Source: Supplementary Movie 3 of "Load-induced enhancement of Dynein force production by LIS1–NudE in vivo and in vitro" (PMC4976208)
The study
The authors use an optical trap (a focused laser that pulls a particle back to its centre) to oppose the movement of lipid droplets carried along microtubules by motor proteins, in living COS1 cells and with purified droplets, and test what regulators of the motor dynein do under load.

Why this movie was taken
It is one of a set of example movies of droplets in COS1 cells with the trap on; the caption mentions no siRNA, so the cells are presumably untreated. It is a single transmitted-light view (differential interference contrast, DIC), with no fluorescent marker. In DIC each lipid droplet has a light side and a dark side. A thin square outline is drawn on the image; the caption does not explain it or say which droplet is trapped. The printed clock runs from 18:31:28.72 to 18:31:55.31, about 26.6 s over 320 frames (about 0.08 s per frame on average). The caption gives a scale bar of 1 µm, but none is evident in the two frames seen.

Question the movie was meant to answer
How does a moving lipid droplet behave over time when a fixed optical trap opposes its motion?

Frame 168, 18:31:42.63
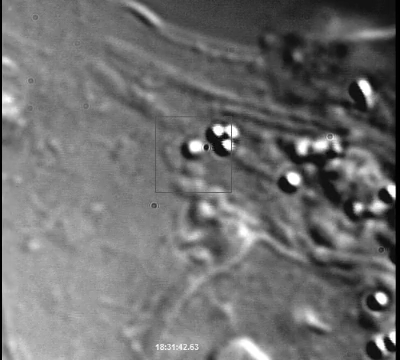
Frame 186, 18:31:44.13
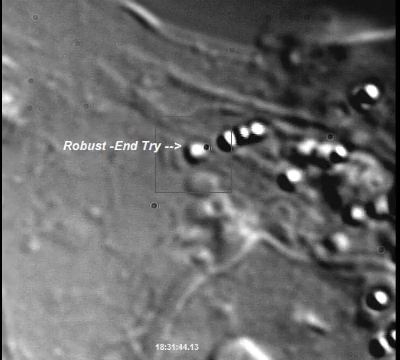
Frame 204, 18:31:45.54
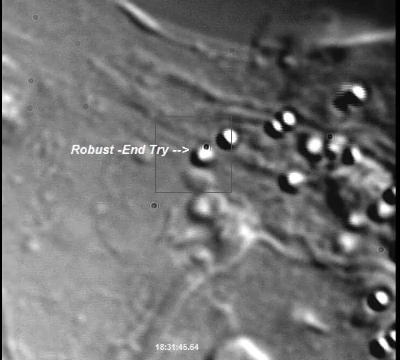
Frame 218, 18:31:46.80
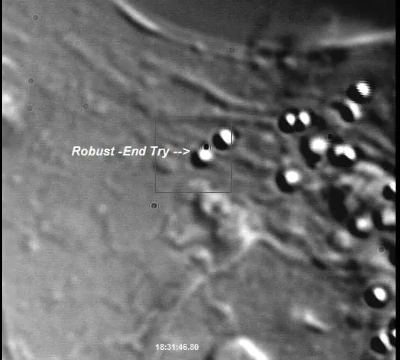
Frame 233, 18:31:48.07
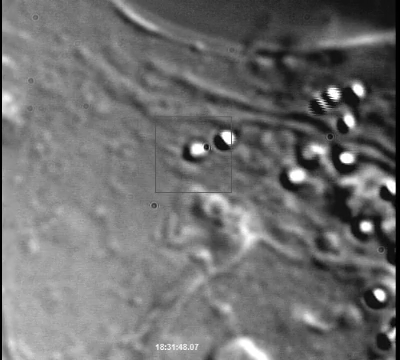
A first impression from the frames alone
The inward pull speeds up as trap load should be rising. The droplet creeps over roughly the first second, then gains most of its advance in about half a second before 45.6, ending near three-quarters of a diameter from rest. A fixed motor team should slow as a spring-like trap pulls harder. Acceleration therefore suggests that more dyneins joined, that the engaged dyneins changed state under load (for example through LIS1-NudE), that an opposing kinesin or a tether let go midway, or that slack was taken up. The trap could also soften far from its centre, because a trap is spring-like only over a limited range. The speed change is visible; its mechanism is inference.

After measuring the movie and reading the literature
Droplet speeds up near the trap's force limit
In one pull, a lipid droplet dragged against a laser trap paused and then moved 2.6 times faster, but it did so near the distance at which the authors say their trap has reached its greatest force, so whether the load was still rising is not known.

A droplet hauled by motors against a spring-like trap should slow as it goes. The first reader saw one speed up, and in this single pull it did. With the camera speck masked, two templates and the dark crescent give the same curve. The droplet starts at 6 pixels/s, creeps, hesitates for about 0.3 s, then runs at 10.3+-0.2 pixels/s for 0.6 s: 2.6 times its earlier average and 1.7 times its opening speed. It then slows, stalls, slips and is pulled back. Its path turns by about 40 degrees at the restart. Background texture hardly moves and the clock has no gap.

Whether load was still rising cannot be settled, because there is no force record for this movie. Specks shared with Movie 9 give 39.5 nm per pixel; the bead calibration suggests about 31. From the pre-pull rest, the fast phase starts at 0.20-0.25 micron. The paper marks maximum trapping force at 0.2 micron in Figure 1b and treats 200 nm as the limit in its simulations. That favours load no longer rising. But the rest position shifts: measured from where the droplet sat just after the pull, the fast phase starts at only 0.11-0.14 micron, inside the limit.

All four tracked pulls that went well past 0.2 micron, in Movies 3, 4, 5 and 7, moved faster at some stage beyond it. Three of these are escapes chosen by the authors. Other counts speak against a simple softening trap: three of the four slow again farther out, Movie 5 speeds up from 0.1-0.2 micron, and a later pull of the Movie 3 droplet reached 0.21-0.26 micron and detached without a fast phase. The stall at 0.49-0.63 micron shows that something still opposed it.

I keep loss of rising load as the leading cause, at about 50%. A freed obstacle, slack or change of track comes next, supported by the pause and turn in this one pull. Motor recruitment or a LIS1-NudE change is possible but unsupported: the authors report longer pulls, not faster ones. None of these causes was tested.

The nearest known result is the source paper's Figure 1b, which plots a creep, step, pause and dash without analysing speed. The 2019 follow-up uses the same 200 nm limit. What is left is one measured example. Figures 2-5, Supplementary pages 2-5 and the knock-down movies were not viewed. The deciding test is the 2 kHz force record for this pull.

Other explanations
1. Release of an obstacle or tether, taken-up slack, or a change of microtubule: 28%. For: a pause, then a turn of about 40 deg as speed rises, in this one pull. Against: no tether or track is visible; the turn was not looked for in other pulls.
2. More dyneins engaging, or a LIS1-NudE change, under load that is really rising: 15%. For: if the post-pull rest is the trap centre, load was still rising when the speed-up began; this is the fifth labelled try. Against: the paper reports longer force duration and about 25% more force, not faster movement, and states that velocity is unaffected with LIS1 and NudE. Deciding tests not run: force against speed, and the knock-downs.
3. Opposing kinesin letting go: 5%. Would look the same; untested.
4. Tracking, speck occlusion, drift or splicing: 2%. Tested and not found.

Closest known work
Nearest: PMC4976208 (source, opened). Same droplets and trap; plots uneven pulls, one of them creep-step-pause-dash, and gives the 200 nm limit. Left as new: only the measured speeds, the pause and the turn in this one pull.
PMC6335402 (2019 follow-up, passages opened): same assay; counts detachments within 200 nm of trap centre as escape attempts; nothing on acceleration in the passages returned.
PMC13507173 (passages opened): phagosome speed depends roughly linearly on opposing magnetic force, so speed rises as load falls; 30 s averages, no optical trap.
PMC4674899 (search abstract only): endosomes gradually stall against an elastic tether, the expected behaviour when load truly rises.
PMC6783262 (search abstract only): motors bypassing obstacles in vitro; relevant to rival 1.

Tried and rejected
- Steady acceleration through the pull: rejected; brisk, creep, pause, fast, slow.
- Drift or spliced frames: not found.
- Shared threshold at exactly 0.2 um: not supported.
- 'Every pull reaching 0.2 um speeds up': contradicted by this droplet's 48-49 s pull.
- A fixed rest position as trap centre: weakened; it shifts by up to about 3 px.
- A check's window for try 3 missed its peak: it printed 1.0 px, while the a check plot shows about 1.9 px, so try 2 and 3 values are not used.
- Small-patch NCC drift references: unreliable.
- Interlace test for native scale: inconclusive; two-Gaussian droplet diameter depends on angle and the bright side is saturated.
- Movie 9: defocuses, not measured.

